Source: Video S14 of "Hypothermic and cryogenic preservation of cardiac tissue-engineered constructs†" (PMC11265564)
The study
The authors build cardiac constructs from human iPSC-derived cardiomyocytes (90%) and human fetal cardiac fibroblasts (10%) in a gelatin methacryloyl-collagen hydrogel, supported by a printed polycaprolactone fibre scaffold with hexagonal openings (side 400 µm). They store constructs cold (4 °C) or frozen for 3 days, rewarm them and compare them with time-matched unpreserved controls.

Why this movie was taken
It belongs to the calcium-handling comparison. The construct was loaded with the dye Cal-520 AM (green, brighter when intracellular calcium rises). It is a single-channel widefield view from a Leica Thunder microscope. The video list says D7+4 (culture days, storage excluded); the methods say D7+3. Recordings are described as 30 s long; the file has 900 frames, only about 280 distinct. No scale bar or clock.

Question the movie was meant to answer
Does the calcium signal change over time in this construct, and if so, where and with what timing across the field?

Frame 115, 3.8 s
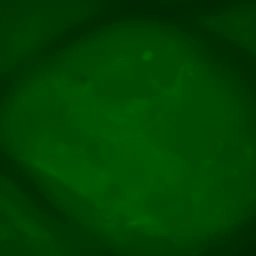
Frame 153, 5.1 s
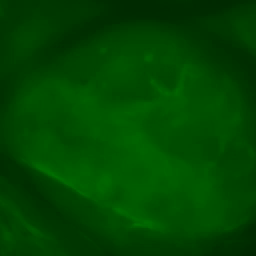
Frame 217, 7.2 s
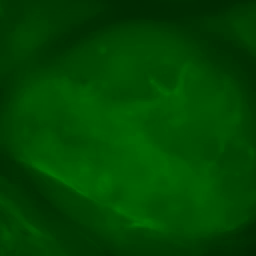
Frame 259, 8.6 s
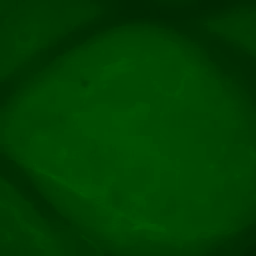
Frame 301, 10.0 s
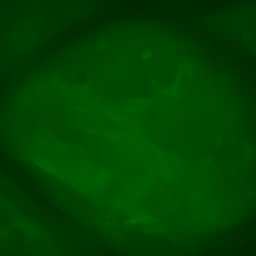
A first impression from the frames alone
A single cell runs a slow calcium rhythm close to one event per three tissue beats, but its phase slides. Seen: the cell lights up near 3.8, 10.0, 16.3, 22.3 and 28.7 s, for just under 2 s each, while a tissue transient lasts about 1 s. The onsets fall about 0.85, 0.6 and 0.5 s after tissue upstrokes 2, 5 and 8, then about 0.1 and 0.2 s before upstrokes 11 and 14. Inference: the steady move to an earlier phase argues against capture by every third beat and against contraction or refocusing as the trigger, because the last two events start with the tissue still. A free-running oscillator of about 6.2 s inside a beating syncytium fits best. It may be a poorly coupled cardiomyocyte with slow store release, or a fibroblast. The frames do not identify the cell.

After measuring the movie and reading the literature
Two cells keep rhythms unlike the surrounding tissue
In a lab-grown human heart tissue that beats together about every 2.2 seconds, two small round cells flash with calcium on other regular schedules, about every 6.2 and 2.6 seconds, so they do not simply follow the common beat.

Cell type, electrical coupling and mechanism are untested here; the file cannot supply pacing, staining or depth. What follows is timing.

The construct beats together: 14 transients in 30 s, 2.16 s apart, and 419 of 460 field blocks follow the mean trace. A small round cell near the top, A, lights up five times instead, every 6.2 s for about 1.8 s. Its contrast rises from 1-3 to 16-18 grey levels without saturation. The first reader's times hold.

If A answered every third beat, its delay would be constant. It moves from 0.86 s after the beat to 0.35 s before it. A private clock predicts a held-out onset to 0.12 s, about one acquired image; a fixed delay misses by 0.59 s. Two of five onsets come before the tissue moves, and contrast persists while the cell is carried by contraction, so refocusing is very unlikely.

The reader missed a second cell, B, which fires 11 times at 2.58 s and passes through the whole tissue cycle twice. It plainly does not follow beat for beat. Yet some measurements count against full independence. Its period is 1.195 tissue beats, close to 6:5; the tissue's beat count fits it slightly better than an even clock; and its intervals vary by about 0.1 s with tissue phase (p = 0.013 and 0.054, uncorrected). Weak influence is therefore open. A shows no such dependence, but with four intervals that says little.

In the presumed HypoThermosol movie, 2 of 12 plotted sites fire every 2.1 and 2.8 s with phase scattered against six common beats; a third joins all six and usually adds an extra event. The presumed fast-frozen movie has several rhythms, but no common beat to compare, and 4 of 9 measured sites share one rhythm.

The simplest account is immature cardiomyocytes poorly coupled to the sheet. The periods are ordinary for such cells. A fibroblast remains possible for A. The nearest paper, PMC12477673, shows the same drifting delay, and intermittent entrainment, for engineered hiPSC-CM tissue in a rabbit heart.

The source paper describes single-cell and cluster beating mainly after preservation and calls controls often synchronised; Figs 2, 3 and 5 show no single-cell timing. What is left as new is small: two measured cells out of step in one construct, probably the unpreserved control by file order.

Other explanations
Weak influence of the tissue on the cells (electrical or mechanical) without 1:1 capture: 35% for B, 15% for A; this overlaps the best explanation. For: B's near 6:5 ratio and phase-dependent intervals; A's short third interval of 5.94 s. Against: 10 intervals of B only, uncorrected p values, A fits an even clock better (0.11 s) than the tissue's beat count (0.17 s).
A captured by every third beat: 3%. Against: offset slides 1.2 s; held-out error 0.59 s against 0.12 s.
Fibroblast or other non-muscle calcium oscillator: 20% for A, less for B. For: 10% fibroblasts; A's transient is about twice as long as the tissue's. Against: steep onset, 3% interval variation. No marker.
Refocusing by contraction: under 3%. Against: 2 of 5 A onsets precede tissue motion at a fixed position and contrast persists as the cell moves. The other 3 onsets do not test it.
Display or splice artefact: under 1%; no saturation, and A and B change independently.

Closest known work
Nearest: PMC12477673 (opened). Cal-520-loaded hiPSC-CM tissues implanted in rabbit heart fire regularly but independently of the host, giving a drifting delay, with intermittent entrainment and no sign of gap junctions. Same: dye, cell type, drift as the sign of independence. Differs: a whole tissue in a foreign heart, against single cells inside their own construct.
PMC8178324 (opened): isolated hES cardiomyocyte intervals 0.44-7.2 s, clusters 0.75-3.9 s; covers both periods, but cells were separated.
PMC9970973 (opened in passages): hiPSC-CM transients 6.25 s apart; adult rat myocytes close to hiPSC-CMs yet uncoupled.
PMC517946 (opened): rat myocytes beat independently until coupled, about 90 min after contact.
PMC3069979 (opened in passages): rhythmic whole-cell transients in all 96 hiPSC-CMs.
PMC11265564 (source): unsynchronised clusters and single-cell beating after preservation.
Left as new: measured timing of 2 single cells out of step in one probably unpreserved construct.

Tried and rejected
My first draft said contraction does not entrain the cells; narrowed after a check, because B may be 6:5 or phase-influenced. It also called fast-frozen rhythms unshared; corrected: 4 of 9 measured sites share one 2.8 s rhythm (r 0.93-0.98) and two others correlate at 0.74. Onsets 'in still tissue' narrowed to 2 of 5.
Fixed-region trace suggested A responds to beats at 5.2 and 11.6 s; it was motion. Of 16 residual peaks in the main movie, 2 were clear; candidates at (82,67), (136,39), (150,62), (149,53) and (72,189) mix with tissue signal and motion, and (172,235), checked separately, gave one late rise; none is counted. A against B phase: scattered, four values. HTS beat detection failed in checks and was redone in a check. Rayleigh tests were non-significant, which is not proof of independence.

